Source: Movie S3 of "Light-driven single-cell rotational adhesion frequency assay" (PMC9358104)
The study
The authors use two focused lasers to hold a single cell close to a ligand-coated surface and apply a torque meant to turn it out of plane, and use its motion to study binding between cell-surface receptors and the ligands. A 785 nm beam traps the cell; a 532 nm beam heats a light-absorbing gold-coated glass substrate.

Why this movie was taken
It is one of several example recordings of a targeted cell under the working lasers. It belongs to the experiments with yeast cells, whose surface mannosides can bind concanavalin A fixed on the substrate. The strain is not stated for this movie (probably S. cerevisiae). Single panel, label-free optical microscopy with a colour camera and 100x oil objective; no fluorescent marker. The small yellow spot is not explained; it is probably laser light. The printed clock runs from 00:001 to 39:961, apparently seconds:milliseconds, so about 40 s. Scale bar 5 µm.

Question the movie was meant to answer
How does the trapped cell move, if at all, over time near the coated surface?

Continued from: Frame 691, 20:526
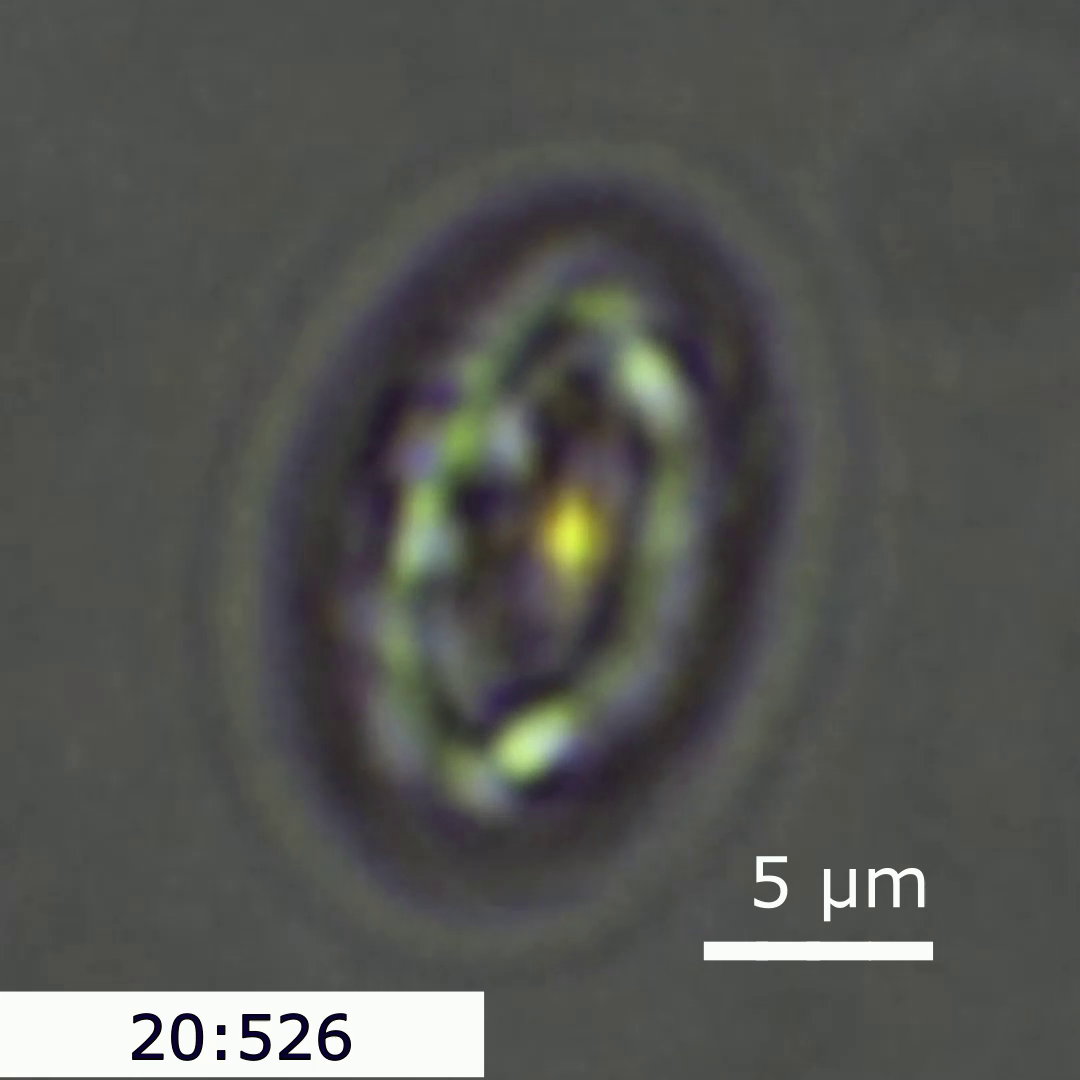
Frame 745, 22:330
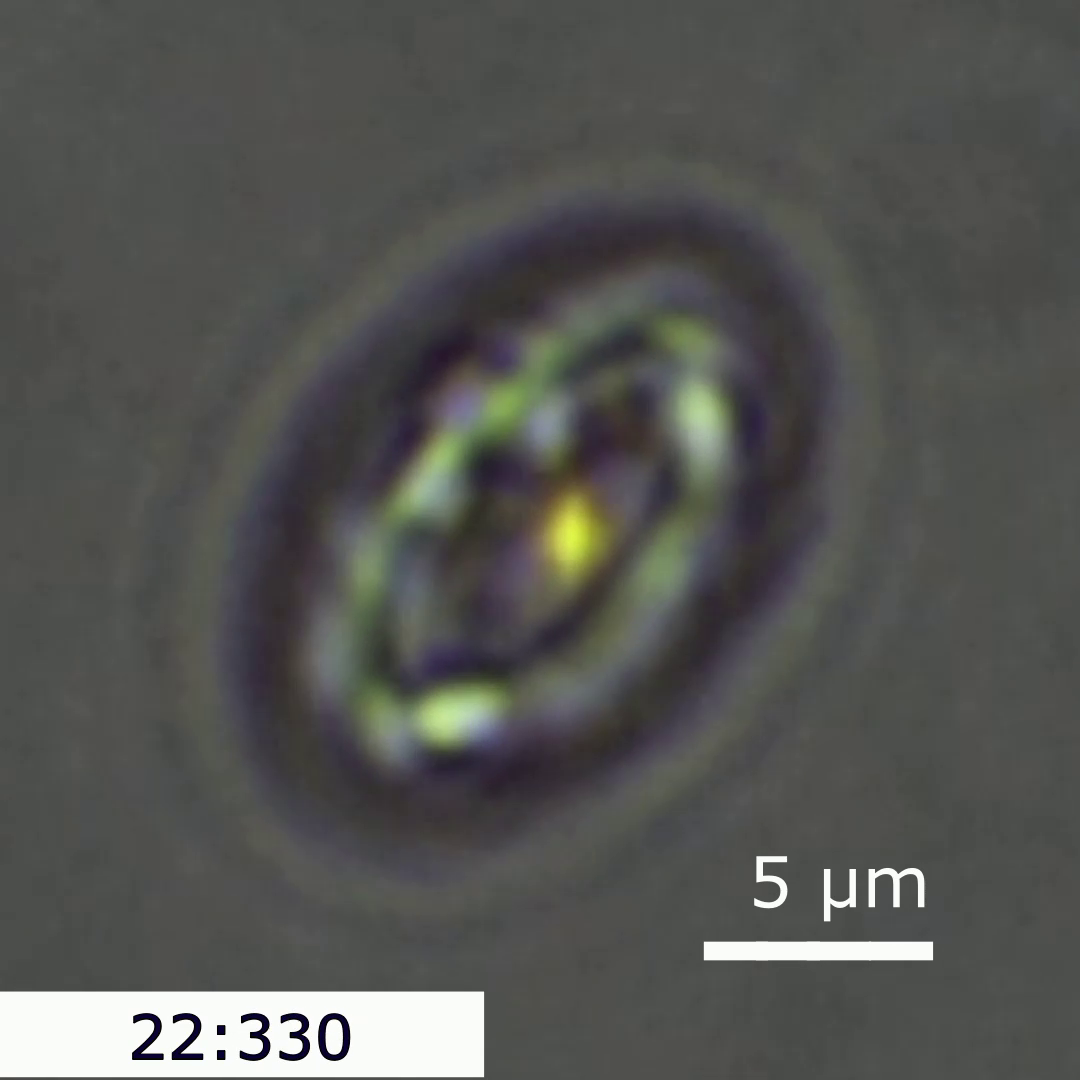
The yeast cell still does not roll out of plane, but its in-plane swivel has become uneven. It turns about 10° in the first 0.3 s, creeps only about 3-5° from 20:827 to 22:029, then turns roughly another 7° by 22:330. The polar bodies and flank granules keep their spacing throughout, so the whole cell turns rigidly. This face has now been held for just over 4 s.

Each fast step goes the same way and the overall turn still pivots on the probable laser spot, which fits renewed torque better than Brownian drift. At this scale a cell stops as soon as torque falls or resistance rises. The slow phase could therefore be a few mannose-concanavalin A bonds away from the beam axis, holding for about a second and then breaking under load. That would add a brief off-axis tether to the options in the last note. Uneven laser torque or heat-driven flow would give the same stop-and-go pattern, so adhesion remains unproven.

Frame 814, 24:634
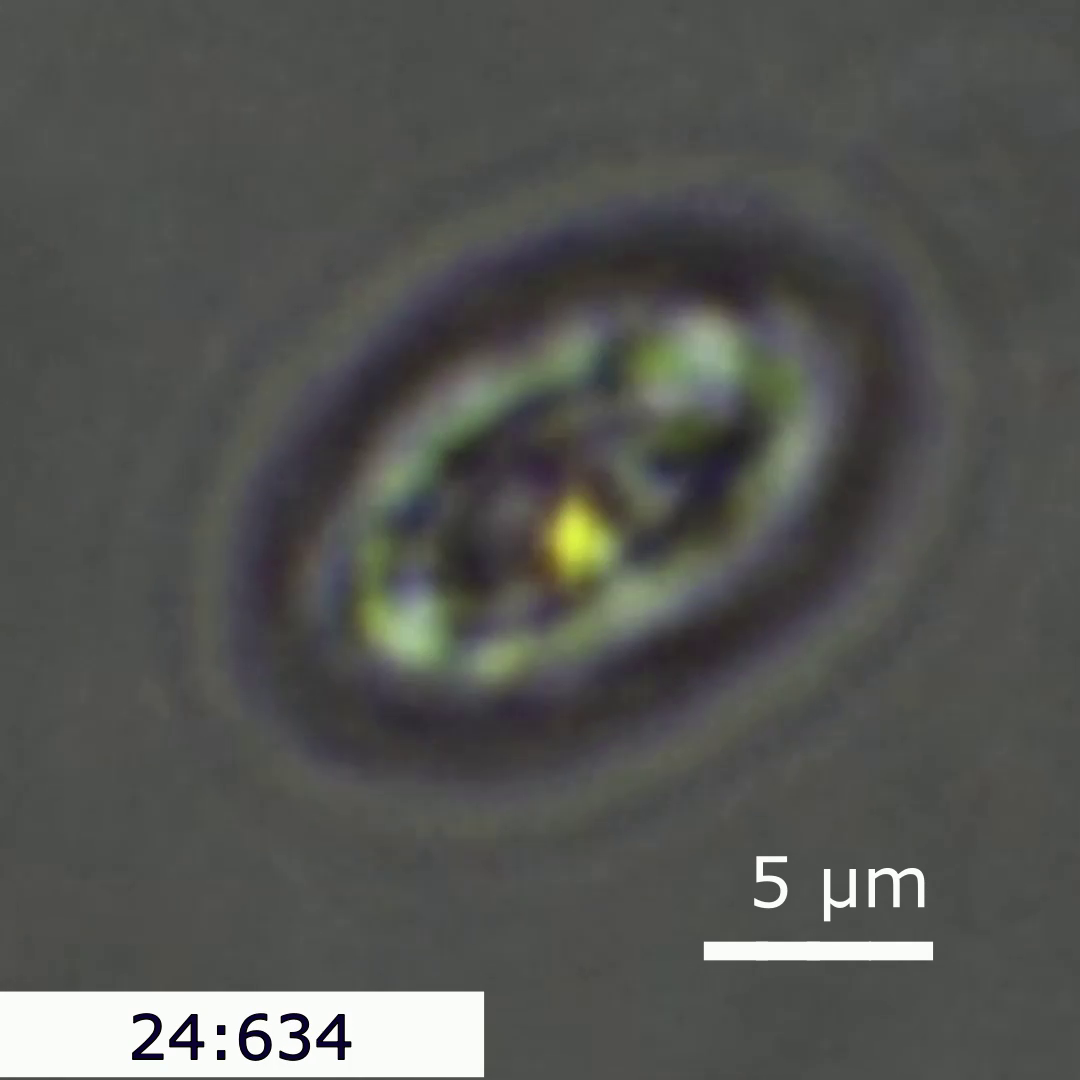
The yeast cell almost stops swivelling for 1.5 s, then breaks out, swivelling first and rolling afterwards. From 22:330 to 23:832 its long axis only rocks back by about 3-4°. It then turns some 20° in plane by 24:4 around the probable laser spot, in the earlier direction and with the same face. By 24:5 rolling has begun, ending a hold of about 6.2 s, and by 24:634 that face has been replaced and the body has shifted about 1 µm.

A free cell this size would drift by a similar few degrees in 1.5 s, so the in-plane stall alone does not show a tether; the torque about the beam axis may simply have lapsed. The roll arrest tells more. Before it, the cell turned about once per 0.75 s, so for six seconds something cancelled or removed that torque. A cluster of mannose-concanavalin A bonds failing in turn could give this sequence. So could a stable trap orientation that the cell escapes once swivelling changes the torque. Whatever the hold was, it proved reversible.

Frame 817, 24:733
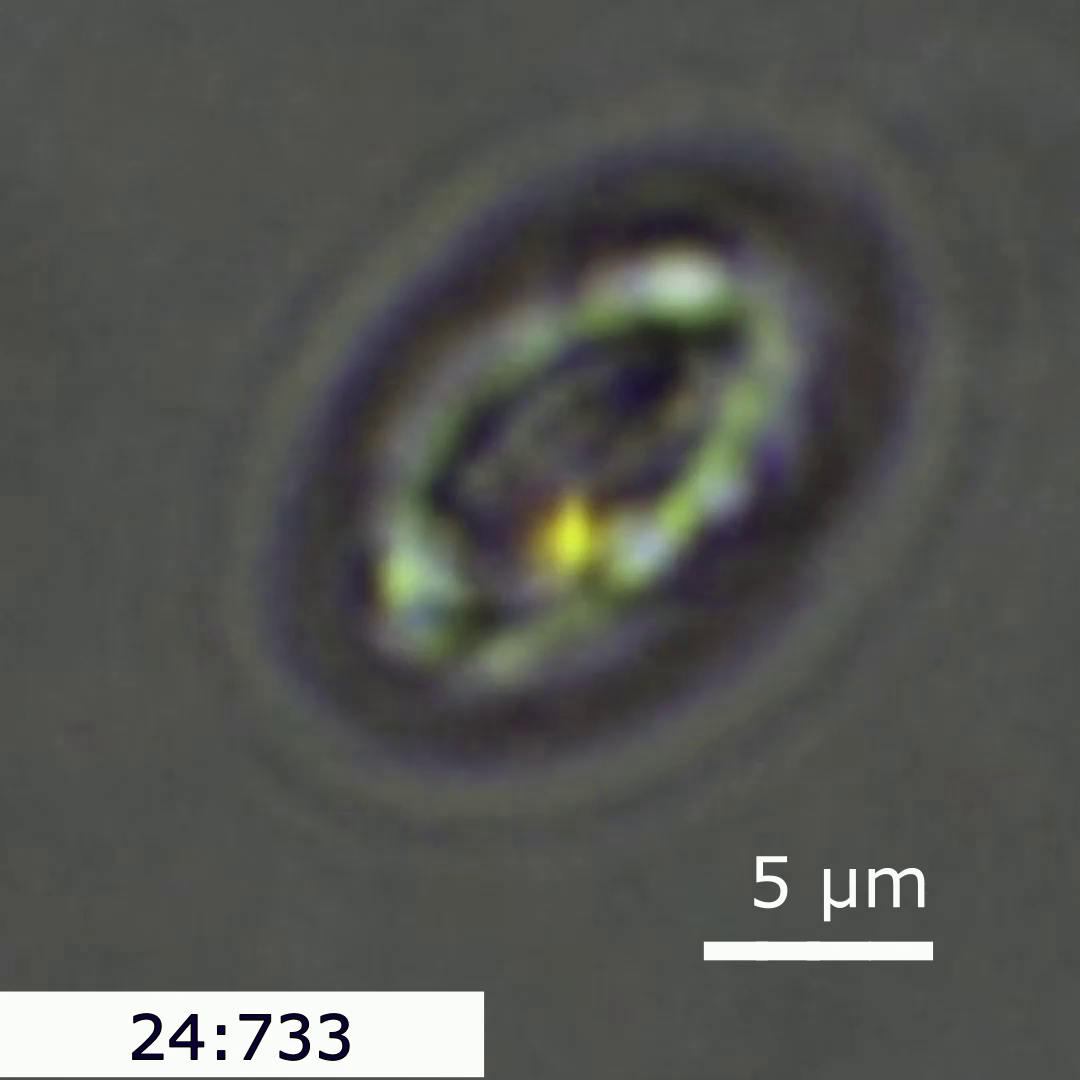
The freed yeast cell is now turning fast: in 0.1 s it rolls out of plane by probably a sixth of a turn, swings its long axis about 11° back toward upright and moves about 0.9 µm farther off the probable laser spot. The view is no longer the held face but roughly its opposite. The bright body near the upper pole lies on the other side of that pole, and granules line the opposite flank, beside the spot. The cell has therefore made nearly half a roll in the 0.3 s since rolling began, already close to its pace before the hold.

The in-plane swing has reversed and no longer pivots on the spot. The shift far exceeds Brownian motion over 0.1 s (roughly 0.1 µm), so trap force or heat-driven flow must be moving the cell. Any mannose-concanavalin A tether strong enough to hold the cell has let go, though brief bonds may still form. The immediate return to full speed suggests that the rolling drive was present, or came back at once, when the resistance ended.

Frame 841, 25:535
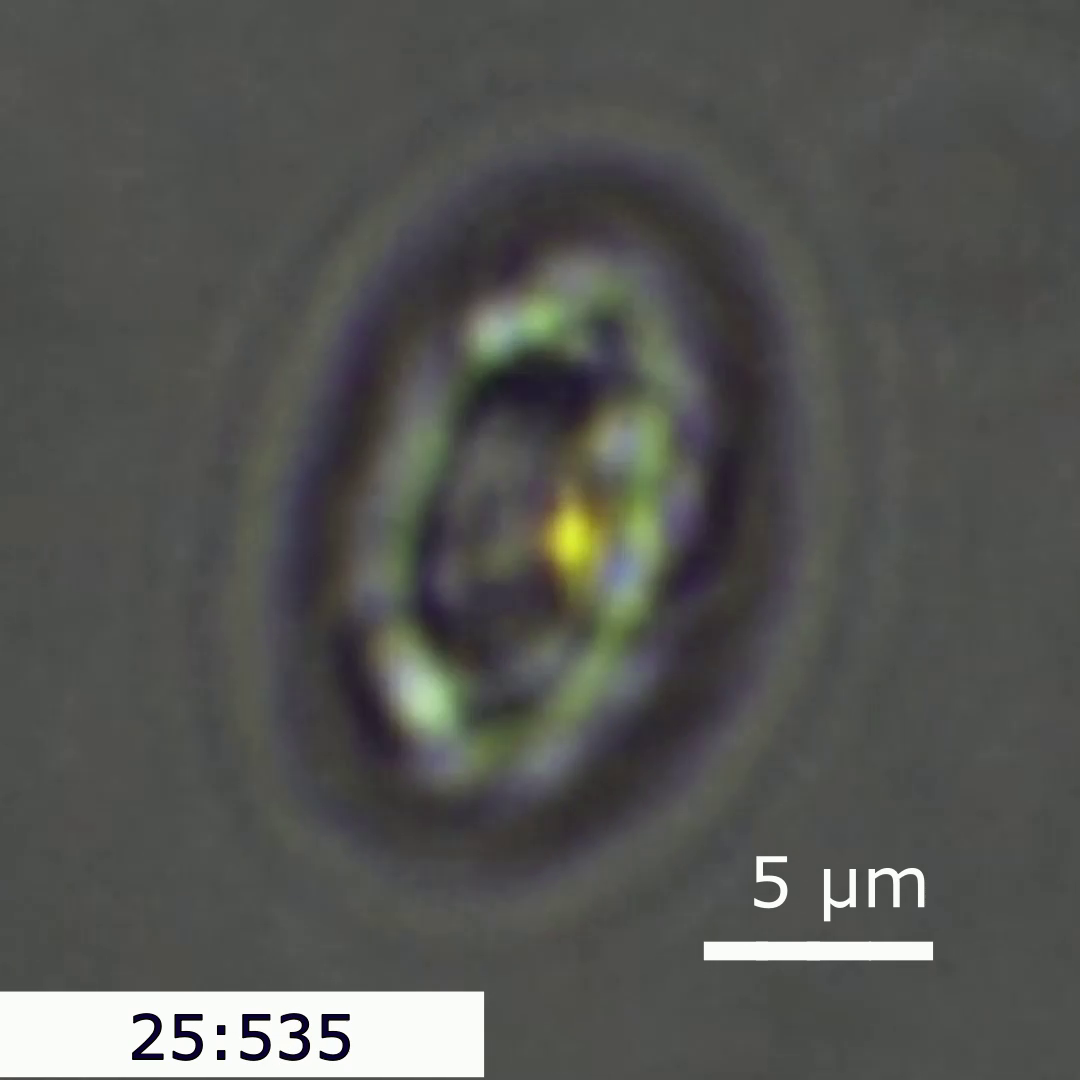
The freed yeast cell is now rolling steadily about its long axis, completing one full turn in about 0.75 s, its usual rate before the long hold. The upper polar body moves from one side of the pole to the other by 25:035, then returns by 25:435. The flank granules appear on the opposite flank at 25:135 and are back beside the probable laser spot by 25:535. The faces follow one another in the same order as in the earlier rolling, so this is a continuous one-way roll rather than a half-turn and return.

The long axis also swings about 30° back toward upright, mostly before 25:135, while the cell recentres by roughly 1 µm. Trap force, pulling the off-centre cell inward, probably contributes to both.

Near 25:135 the cell passes through the face it had held for about 6 s without stopping. That orientation alone does not arrest it, which favours a broken mannose-concanavalin A tether somewhat. Torque may differ now that the cell sits differently in the beam, so adhesion stays unproven.

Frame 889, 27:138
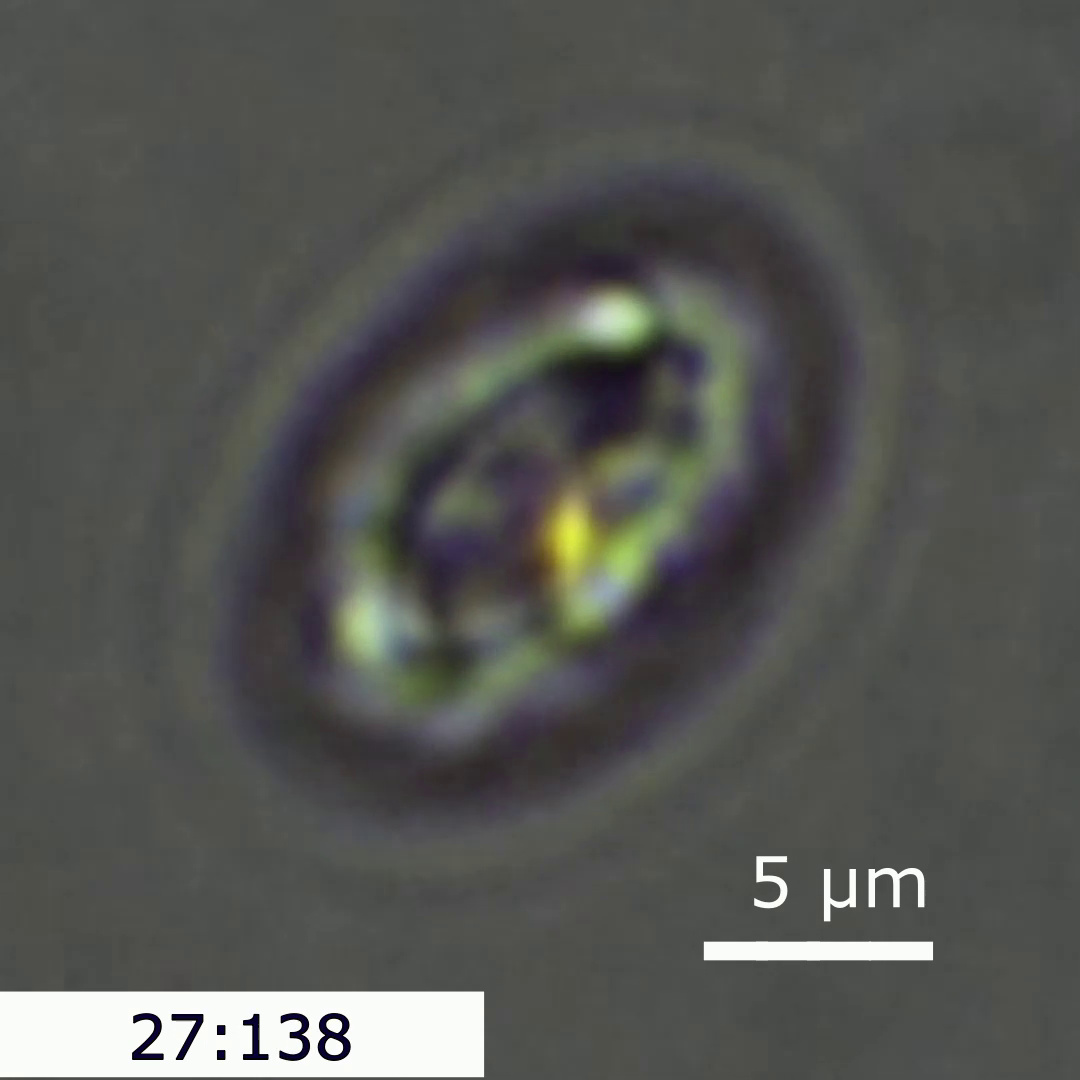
The yeast cell stops rolling again and swivels in plane, but with nearly the opposite face toward the viewer from its first long hold. It first makes almost one more full roll in about 0.8 s, passing the earlier held face near 25:9 without stopping, and halts at 26:3. Now the bright body sits on the other side of the upper pole and the granules line the flank beside the probable laser spot, about half a roll from the first hold. That face persists for 0.8 s while the long axis turns about 27° in the earlier held-phase direction, pivoting within roughly 0.4 µm of the spot. The cell had hesitated for about 0.1 s at nearly this same face near 14:1 and 16:7.

Two long holds half a roll apart cannot come from one sticky wall patch. Different patches with mannose-concanavalin A bonds could each catch the cell, as could a slightly flattened cell with two equivalent stable orientations in the trap. Having passed both angles freely many times, the cell does not obey a fixed optical barrier alone. The continued swivel shows that torque or heat-driven flow still acts, so any bonds resist rolling more than swivelling.

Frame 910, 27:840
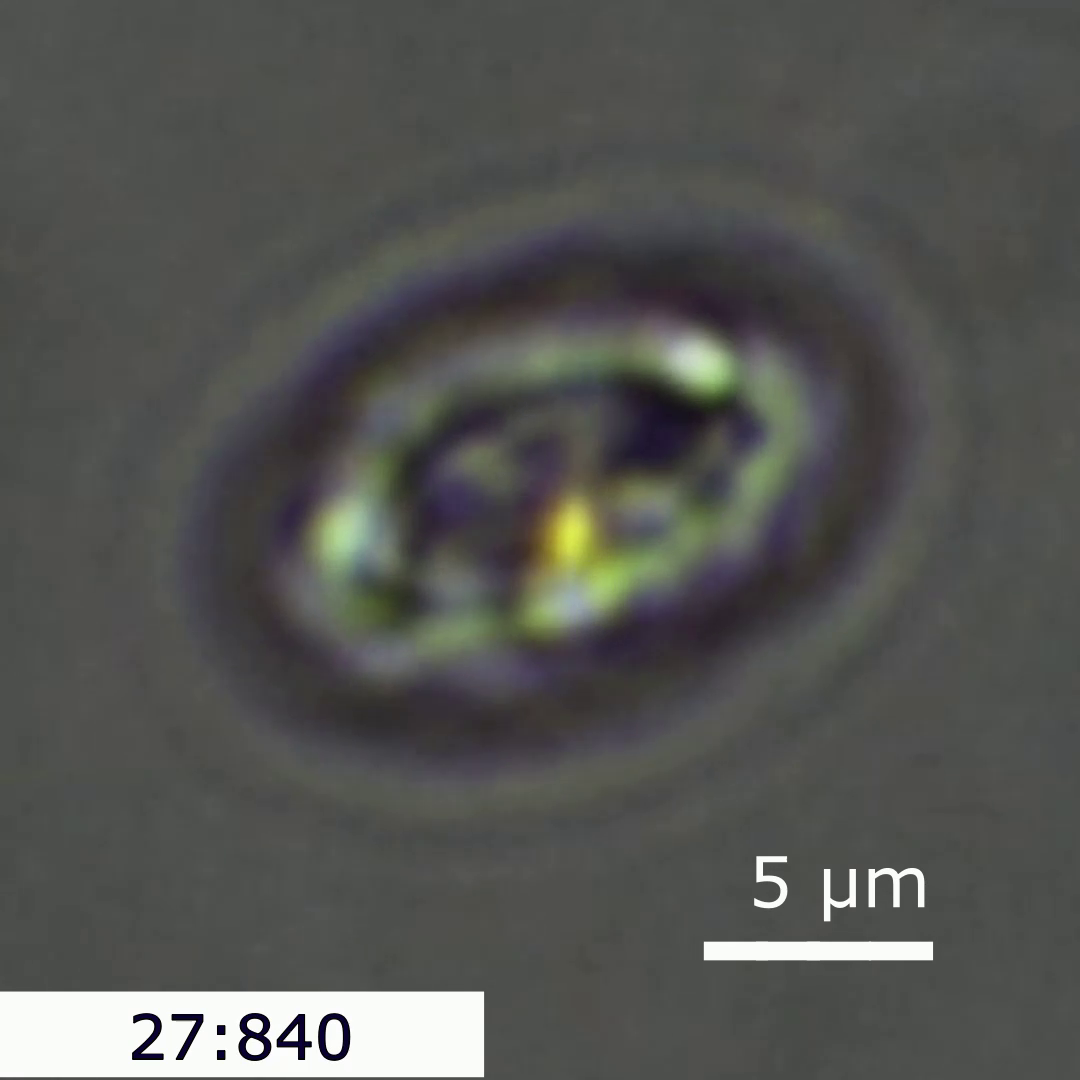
The yeast cell keeps swivelling in plane without rolling, turning about 25° in 0.7 s, the same way and at roughly the same rate as in the previous 0.8 s. The polar bodies, flank granules and dark interior keep their spacing, so this second face has now been held for 1.5 s while the whole cell turns rigidly. The pivot lies within about half a micrometre of the probable laser spot, although the cell's centre sits about 1 µm off, so the beam rather than the cell's middle still sets the axis.

The swivel eases to a few degrees between 27:339 and 27:639, then resumes. That slowing comes some 20° past the tilt where the cell stalled for 1.5 s in its first hold, and the cell swept through the earlier tilt without stalling. A fixed in-plane angle preferred by the trap therefore explains the earlier stall less well, although the cell now shows its other side. Extra mannose-concanavalin A bonds then, or weaker torque, remain possible. A second small sticky patch near the beam or a second stable rolling orientation could explain the present hold.

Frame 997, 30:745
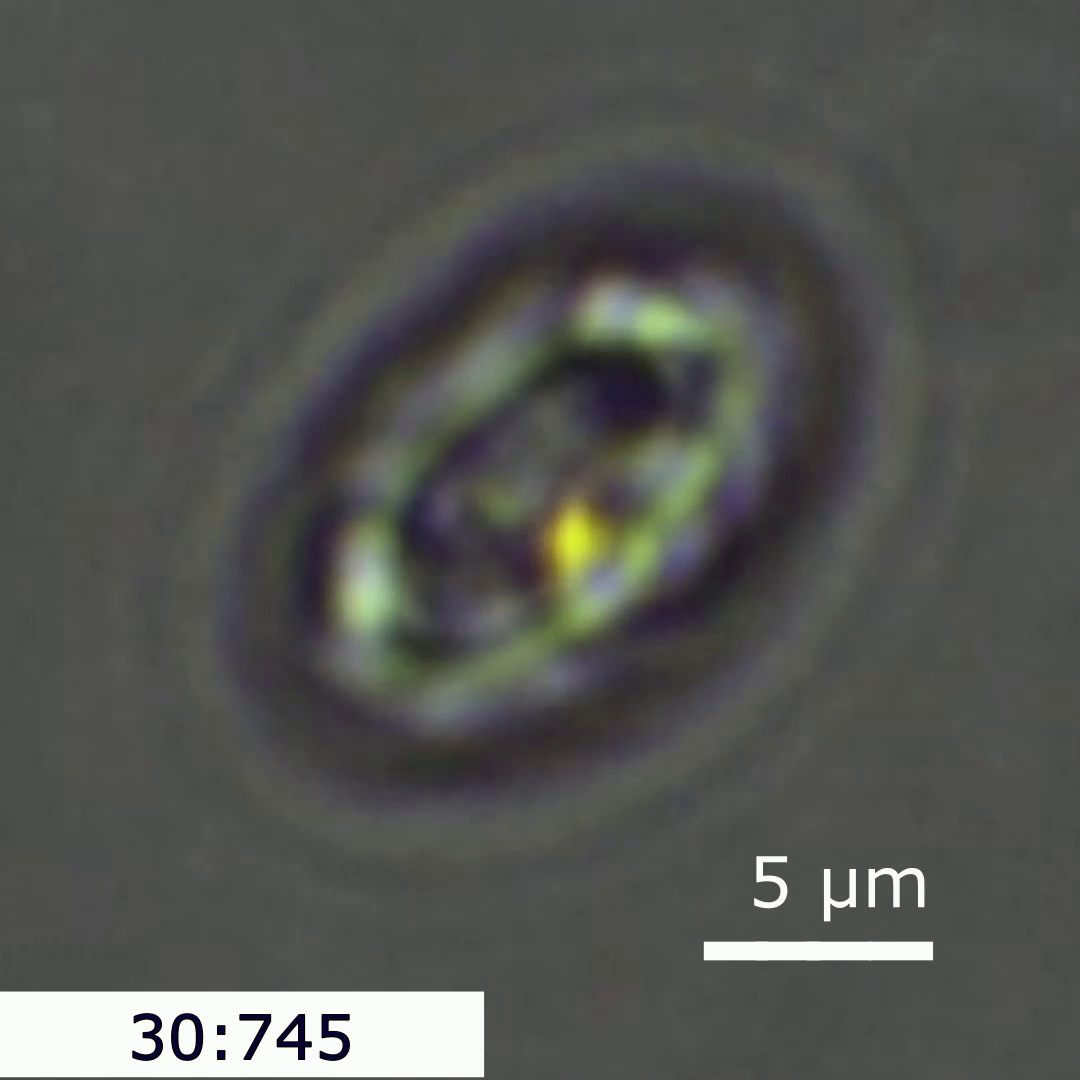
The yeast cell's swivel stalls, then reverses, and the trigger is probably a small out-of-plane slip. The cell goes only about 6° further by 28:340, then stays within about 1-2° until 29:6. By 29:743 the upper polar body has dimmed and split in two with little change in tilt: the cell has rolled slightly, probably by 10-25°, and its centre has jumped about 0.2 µm. It then holds this new face while the long axis swings some 28° back toward upright, most of it after 30:244, with the pivot still within about 0.6 µm of the probable laser spot.

A strained mannose-concanavalin A tether can recoil, but recoil should start fast and fade, whereas this swing speeds up. A changed laser torque or heat-driven flow after the slip fits better. The quick slip followed by renewed arrest could mean that part of a bond cluster failed and the rest, or new bonds, took the load; a shallow step between trap orientations would look similar. Bonds could have helped hold the stall of more than a second, but they are unlikely to drive the return.

